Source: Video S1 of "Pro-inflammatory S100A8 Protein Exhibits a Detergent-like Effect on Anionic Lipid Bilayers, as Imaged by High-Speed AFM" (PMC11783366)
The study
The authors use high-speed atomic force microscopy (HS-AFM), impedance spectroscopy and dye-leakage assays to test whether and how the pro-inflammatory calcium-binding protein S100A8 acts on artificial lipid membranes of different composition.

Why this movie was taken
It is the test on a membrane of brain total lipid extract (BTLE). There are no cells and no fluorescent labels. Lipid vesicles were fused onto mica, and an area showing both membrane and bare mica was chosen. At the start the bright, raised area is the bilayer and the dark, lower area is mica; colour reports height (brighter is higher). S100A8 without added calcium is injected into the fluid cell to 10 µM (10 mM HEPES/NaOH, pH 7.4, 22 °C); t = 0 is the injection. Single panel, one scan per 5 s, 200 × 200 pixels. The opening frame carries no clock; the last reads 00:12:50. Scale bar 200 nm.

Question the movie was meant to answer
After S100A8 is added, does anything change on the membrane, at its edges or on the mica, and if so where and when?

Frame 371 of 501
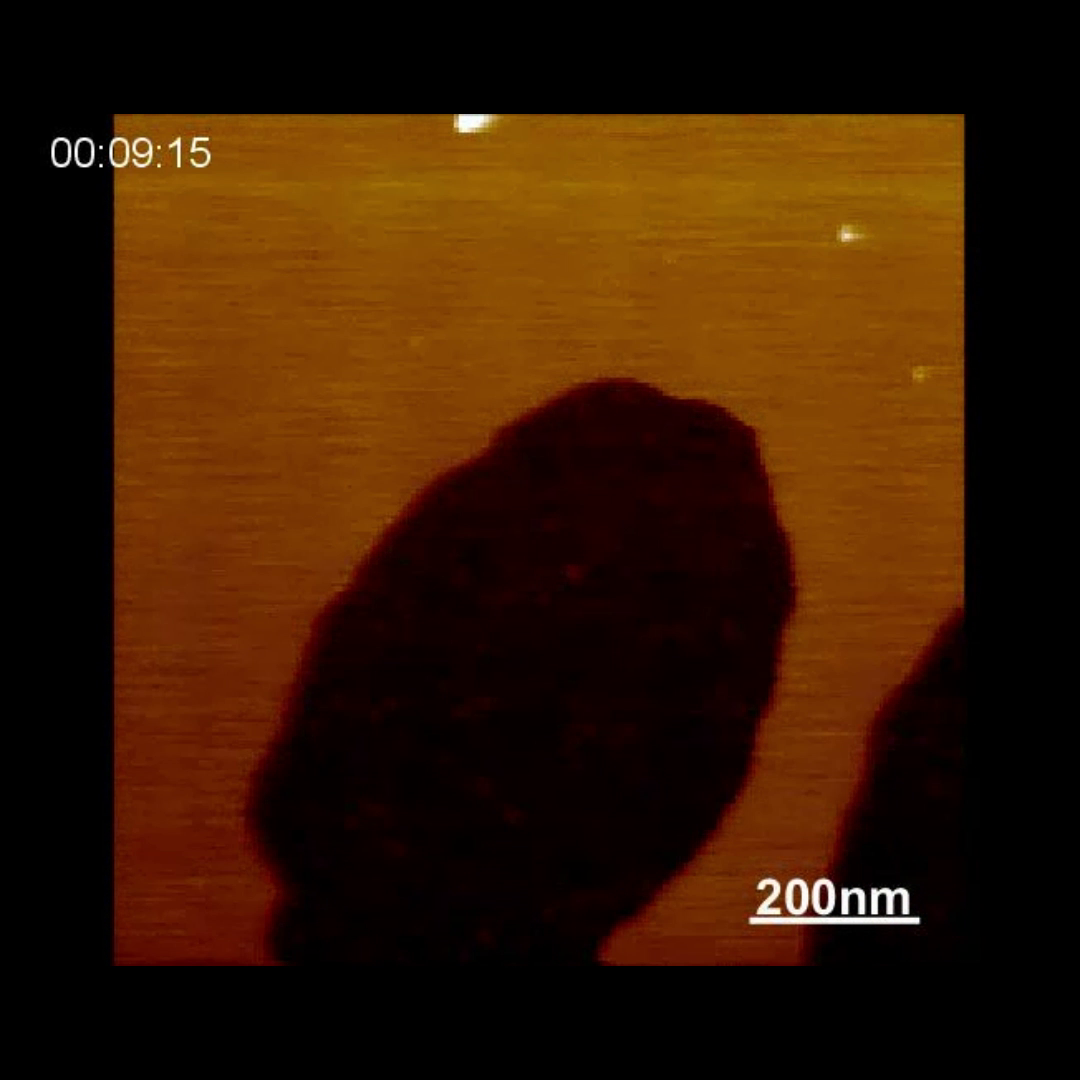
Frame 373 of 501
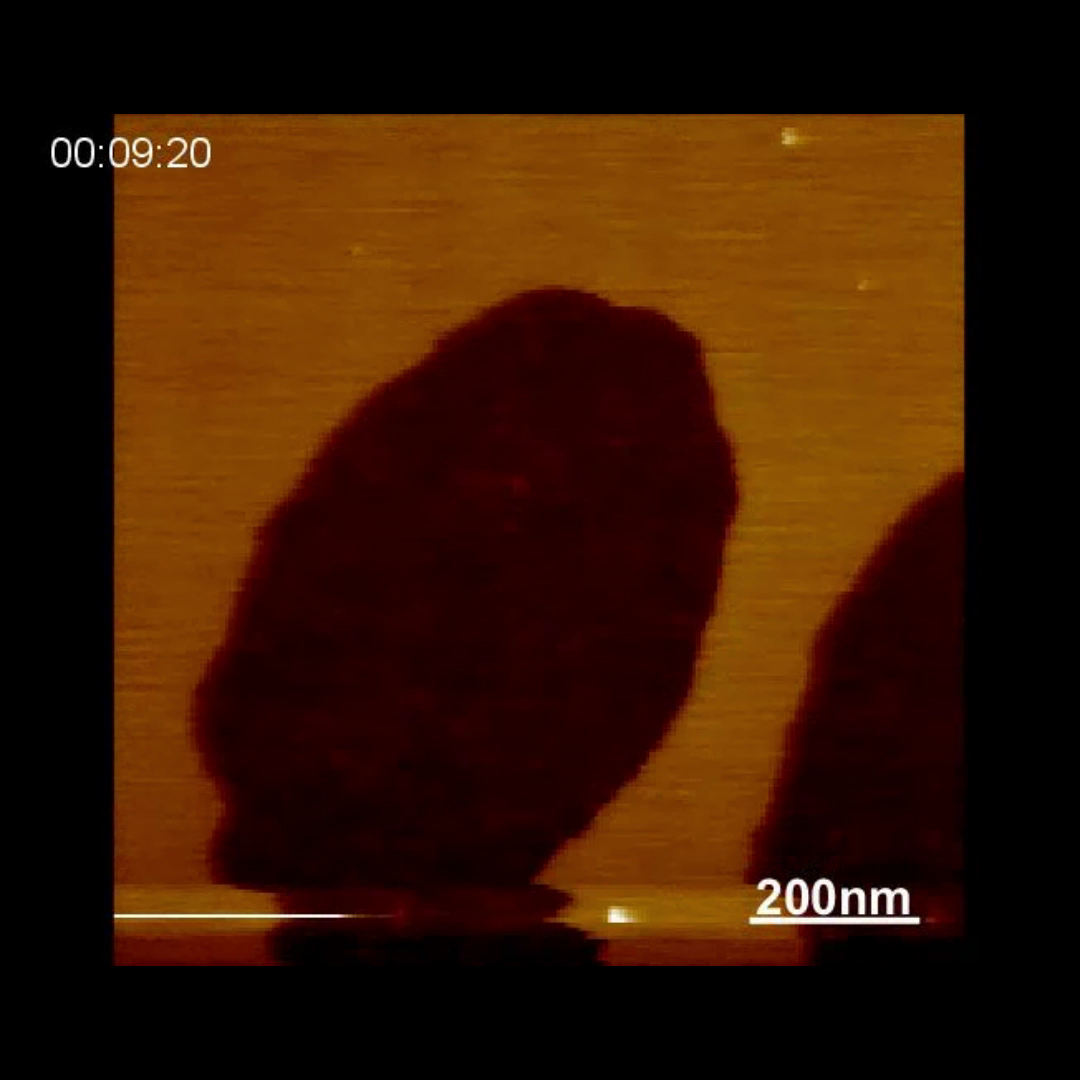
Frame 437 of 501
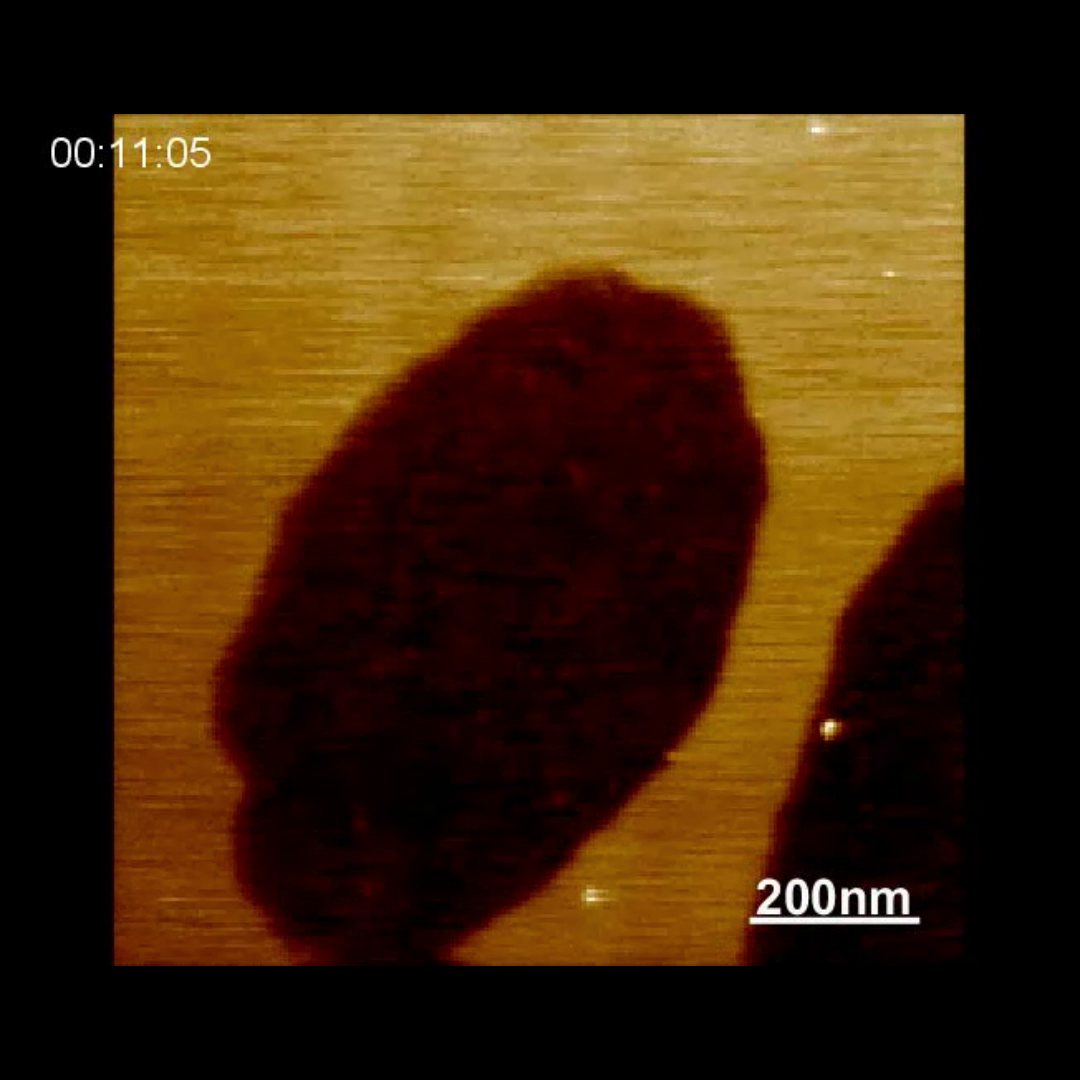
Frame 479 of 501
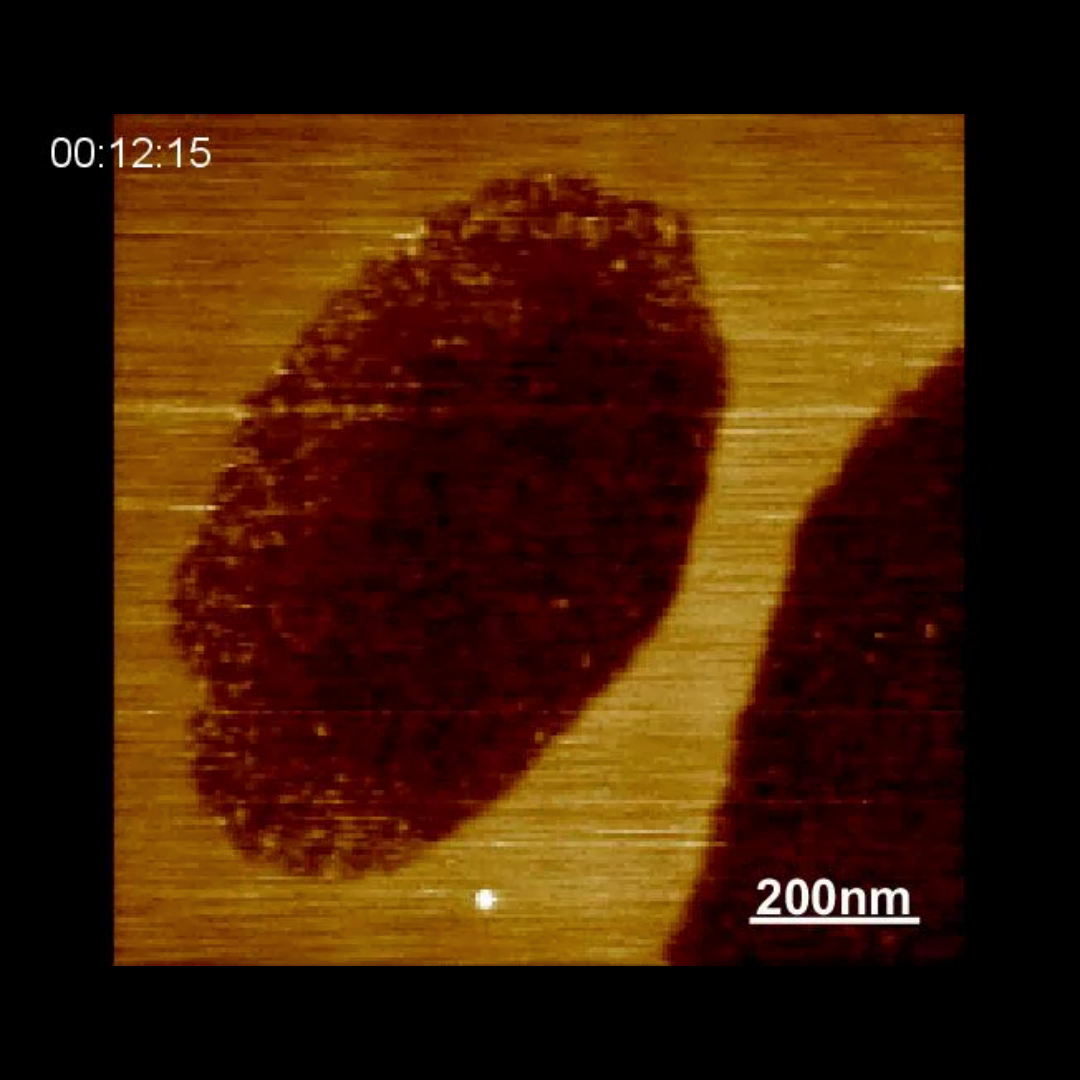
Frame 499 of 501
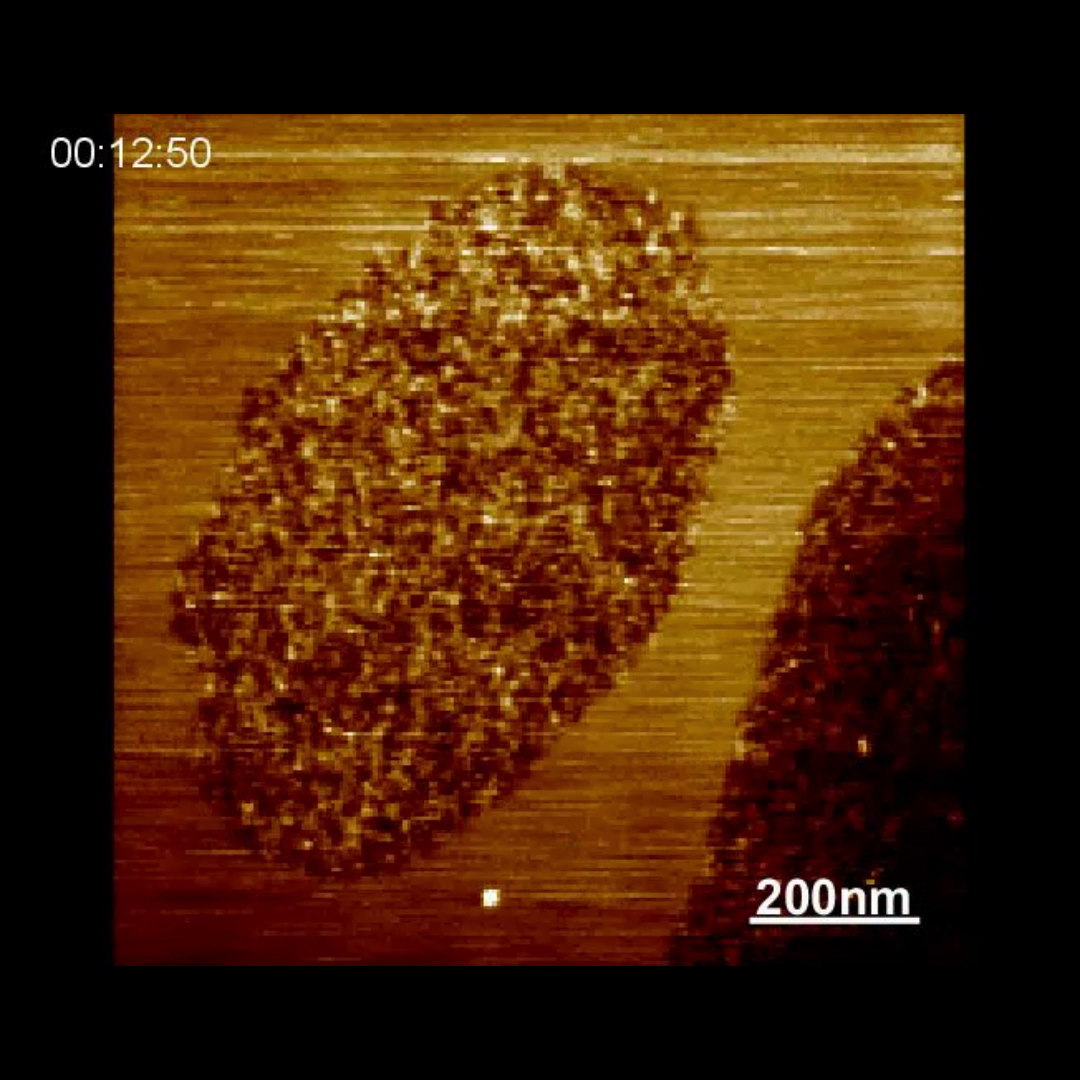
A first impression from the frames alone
Edges of the narrow bilayer bridge respond late, as if the bridge were a drained lipid strip. Seen: the broad-sheet rim carries grains from about 11:35-12:00, while both bridge-side rims stay almost bare to 12:25. The exposed bridge-side stretch begins near the main defect's shoulder, where the sheet widens and grains are present. By 12:50 grains line both bridge-side rims. Inference: if grains are fed by mobile protein, lipid or complexes spreading laterally on the membrane, a strip about 130 nm wide with an open edge on each side has little area to supply them and loses material both ways. An alternative is a signal or material moving beneath or over the sheet and reaching the second defect after crossing the bridge. Neither has been tested, and one bridge is a single case.

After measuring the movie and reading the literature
Grains reach narrow-bridge edges half a minute late
In one movie, as added S100A8 coats bare mica around a membrane, visible grains appear along the edges next to wide membrane about 20-35 seconds before they appear along the narrowest part of a membrane bridge, but with only one bridge the cause of the delay is untested.

The cause of this delay cannot be decided from one bridge in one movie: the tests needed (many bridges, a repeat on the same lipid, the whole second window, labelled protein) do not exist here. The delay itself is real.

S100A8 was added to a brain-lipid bilayer with two exposed mica windows separated by a bridge about 138 nm wide. With scans aligned and texture measured clear of the step edge, 9 of 9 rim sectors of the main window beside sheet narrower than 250 nm became grainy only between 750 and 765 s, while 15 of 15 beside wider sheet did so at 720-745 s. The narrowest bridge rims lag the broadest by about 25-35 s. Each scan is stored as three identical frames, so this is five to seven scans. Scan direction does not explain it, since the two left-hand rims differ. Poor tracking at 755-760 s and a late contrast jump leave an error of a scan or more.

Width and position are hard to separate. At matched diagonal position, narrow sectors are still late (9 of 9) and wide ones early (3 of 3), which favours the first reader. But across all sectors diagonal position correlates with onset at 0.83 against -0.74 for width, and keeps more when the other is removed (0.64 against -0.37). Position plus distance to any rim fits as well (R2 0.69) as position plus distance to a broad rim (0.665). The main window's bridge rim turns grainy together with the mica behind it, as the end of an advance would.

The second window gives mixed evidence. It is rim-first and earlier than a sweep predicts (770 against 782 s), but its widest stretch is among the last to start. Bridge width does not change, so lipid is not visibly drained.

None of the three other movies repeats the pattern; in Video S4 six gaps fade evenly, but lipids and geometry differ.

The source paper pictures the asymmetry in Figure 4A at 750 s without describing it; Figure 6 and the SI add nothing on it. The nearest opened paper reports Pep-1 particles collecting along bilayer rims, not timed filling of mica.

Seen: a late bridge. Inferred: rim-favoured filling plus an uneven direction, about 45%; starved strip, about 25%. No movement of protein or lipid along the sheet was observed.

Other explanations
1. A narrow strip supplies too little mobile protein or complex (the first reader's idea), about 25%. For: the 24 of 24 split by width and the 12 of 12 split at matched diagonal; distance to broad rim is the best single rank predictor of pixel onset (rho 0.72; x+y 0.67; nearest rim 0.46). Against: partial correlation favours position; the wide and narrow sectors are two continuous arcs of one defect; the second defect's widest stretch (249 nm) starts as late as its narrow one; an earlier sector analysis in a shallower, edge-contaminated band gave no width correlation (rho 0.02-0.28, p>0.17); nothing similar in S4. No protein was ever seen moving on the sheet.
2. Literally drained lipid strip, about 5%. Against: bridge width constant to about 0.1 px over 55 s. Lipid loss without a change in outline is not excluded.
3. Signal or material crossing the bridge to the second defect, about 10%. For: second defect late and rim-first. Against: it runs out of the field, protein in solution needs no crossing, and two of its stretches reach threshold at 745-750 s, before the facing main-defect rim (shallow band, part edge error).
4. Scan or display artefact, about 15%. Against: the two left-hand rims are scanned in the same sense yet differ by about 30-35 s, and the contrast exists within single scans at one colour range. For: tracking and contrast change strongly at 755-770 s, just when the late rims cross threshold.

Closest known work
Nearest paper opened, besides the source: PMC12735085 (passages read), Pep-1 on bilayer patches with exposed mica. Same: action starts at bilayer edges, with particles gathering along rims, and edges as nucleation sites. Different: peptide-lipid aggregates and membrane erosion, not filling of mica beside an intact bilayer, and in the passages read no timing against sheet width.
PMC11783366 (source, opened): same movie, with the 750 s still, without rim order or width analysis.
PMC8486851 (passages opened): AFM drive laser can set up lateral flow at mica; bears only on the direction rival, and concerns ions.
PMC8147626 (search abstract only, not opened): lipid diffusion and protein assembly on mica-supported bilayer; no gap filling.
Left as new: the unequal timing of mica filling along the rims of one defect and its match to sheet width in one case. Searches found no such report, within open-access titles and abstracts.

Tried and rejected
Particle-based alignment: the bright spot did not move with the defects at the field shift. Automatic outlines failed once grains filled the defect. Fraction above 0.4 of membrane height and a 10-50 nm rim band were contaminated by step-edge error and the scale bar; the latter gave no width correlation and is reported above. The second defect's lower stretches before 730 s lie under the scale bar and are unusable (the '710 s' onset in a check is this artefact). S4 frames after 435 and S2 frames 649-689 failed segmentation and were not used.

